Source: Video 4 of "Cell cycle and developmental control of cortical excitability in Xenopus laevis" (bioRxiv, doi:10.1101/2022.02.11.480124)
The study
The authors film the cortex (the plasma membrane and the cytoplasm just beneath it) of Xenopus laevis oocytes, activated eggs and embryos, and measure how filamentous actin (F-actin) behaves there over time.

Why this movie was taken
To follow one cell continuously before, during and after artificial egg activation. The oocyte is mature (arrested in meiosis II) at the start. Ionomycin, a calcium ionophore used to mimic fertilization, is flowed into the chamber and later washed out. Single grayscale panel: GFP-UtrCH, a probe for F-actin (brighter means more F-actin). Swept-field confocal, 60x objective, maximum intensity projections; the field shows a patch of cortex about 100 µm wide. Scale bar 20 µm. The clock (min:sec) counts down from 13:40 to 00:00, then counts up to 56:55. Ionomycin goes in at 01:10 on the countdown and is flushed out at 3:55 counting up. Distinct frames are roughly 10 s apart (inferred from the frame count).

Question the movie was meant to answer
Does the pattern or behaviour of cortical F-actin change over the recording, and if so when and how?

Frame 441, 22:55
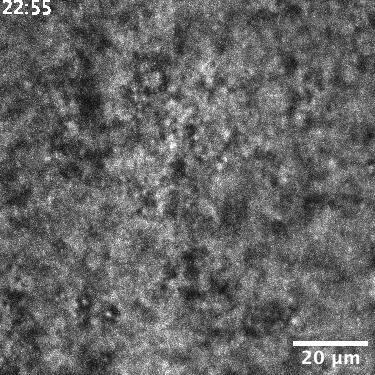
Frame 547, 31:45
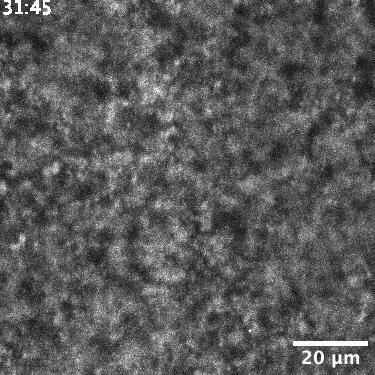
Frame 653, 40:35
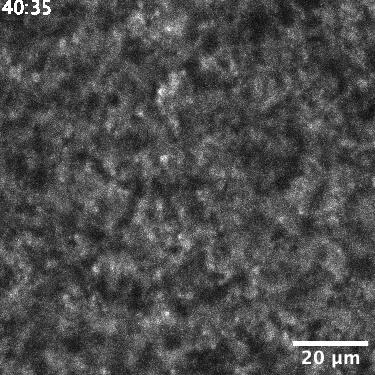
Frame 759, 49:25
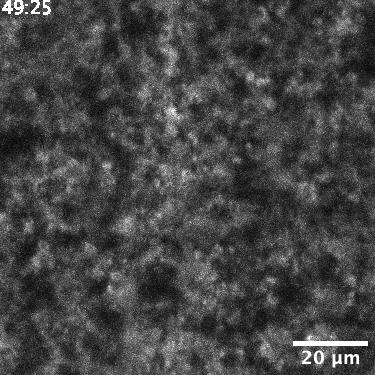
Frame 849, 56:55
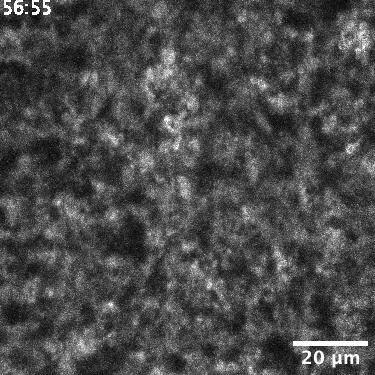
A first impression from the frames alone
Target-like arc around a central F-actin spot. At 46:45 a dome-shaped GFP-UtrCH arc about 15 µm across curves over a bright spot, with a hint of a second inner arc. The notes do not describe it. Inference: it may be part of an outward front from a local pacemaker, as expected in an excitable medium; chance alignment of noisy clumps or a membrane fold is possible. One sampled frame cannot show travel.

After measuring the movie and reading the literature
Brief actin arc, not an expanding ring
In one activated frog egg a curved streak of actin sat over a bright spot for about 40 seconds, but it did not spread outward and a clear arc came with only one of the spot's nine pulses, so it looks like a passing shape in the known flickering actin pattern.

After ionomycin washout the cortex of this oocyte fills with F-actin patches that pulse about once a minute. The first reader saw, in one still at 46:45, a dome-shaped arc over a bright spot and asked whether it was part of a target wave thrown out by a pacemaker. All that follows rests on one arc in one cell.

Seen: the arc is there, in four consecutive sampled frames (723-729), fading by 731. Frame blending and drift do not explain it. The second inner arc could not be isolated.

The claim of an outward front needs two things: growing radius, and repetition with the spot. Both came out against it. Held to the described dome, the best radial speeds are -2 to 0 pixels per 10 s, and every outward speed scores lower; a similar fit returned the right speed for 6 of 6 injected arcs. The spot has nine pulses in the late movie, and a clear arc accompanies one of nine.

Is it unusual? Locally, yes, and this went against my first reading: the dome ranks in the top 1% of 665 random sites searched for the same size of arc, and only 3 of 200 surrogate textures match it at its place. But it was picked by eye from a long movie, and frame 727 itself has a better arc elsewhere, as does a typical late frame. The cortex holds more curved structure than Gaussian surrogates, but so does the mature cortex of Movie 3, which has no periodic waves, so that excess does not mark target waves.

Other evidence against me: arc brightening came 20 s before the pulse at 715 and weakly about 20 s after the pulse at 765, an earlier pulse hinted at outward motion, and outward fronts across the field exceed surrogates, although inward ones do so more. That field search misses weak fronts.

Inferred, not tested: the arc is several neighbouring pulsing clumps or short wave fragments lining up once. One curved wave moving slightly inward is not excluded. Mechanism (Rho, membrane shape) cannot be tested with one F-actin probe and maximum projections.

The nearest paper opened describes this cortex as mobile, irregularly sized F-actin patches; organised spirals in frog oocytes are reported with Ect2 and RGA-3/4 overexpression. In the passages and figures looked at, the source paper shows no target waves in this cell. Nothing new is left beyond one shape.

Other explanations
Outward front from a local pacemaker (about 3%). For: the spot pulsed about every 52-65 s around the event, near the plotted late period. Against: no expansion, and 1 of 9 pulses.
One coherent curved wave moving inward or sideways (about 8%). For: best speeds -2 to 0 px per 10 s; the upper right flank moves 37 to 30 px while the left stays at 27-28. Against: the speed is within the 1 px drift and not uniform. Not excluded.
Membrane fold or ruffle (about 2%). Not testable with one probe and maximum projections; lasting only 40 s argues against it.
Codec, blending, drift or fixed illumination stripe (about 1%): checks.
Vesicle or granule coat (about 1%): no closed ring, large size; untested.

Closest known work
Nearest: PMC10918254 (opened, passages). Activated and fertilised Xenopus eggs show 'mobile, irregularly sized cortical patches of F-actin that translocate through the cortex'. Same system; it does not describe this arc.
PMC9206115 (opened, passages): spiral cores and turbulent waves in Xenopus oocytes with Ect2 plus RGA-3/4. Overexpression and Rho readout; clear and sustained, unlike this arc.
PMC4849138 (Bement 2015): not available. PMC8484676: abstract only. Xiao 2017: only as cited by the source paper.
Left as new: nothing beyond one arc's shape.

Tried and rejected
First free fit: its best arc (120,123, r about 16) was not the described dome, so its '90th percentile' rank does not apply; replaced by the constrained fit in a check, which ranks the dome higher. Radial kymographs disagreed by sector; with the centre on the spot, the earlier pulse's peak radius rose from 19 to 28 px over 711-721 before falling back, a hint of outward motion that did not continue into the arc. Autocorrelation showed no travelling ridge in Movie 4, but none clearly in Movie 1 either, so it is not evidence. Whole-field search: maxima outward 1.32, inward 1.60, stationary 2.16; outward does exceed all 8 surrogates (at most 1.15), as does inward (at most 1.22). It saw injected fronts only at 2.5 SD, not 1.0 or 1.5, so it cannot exclude weak fronts. Random sites at dome size: 156 outward, 222 inward, 287 still of 665.

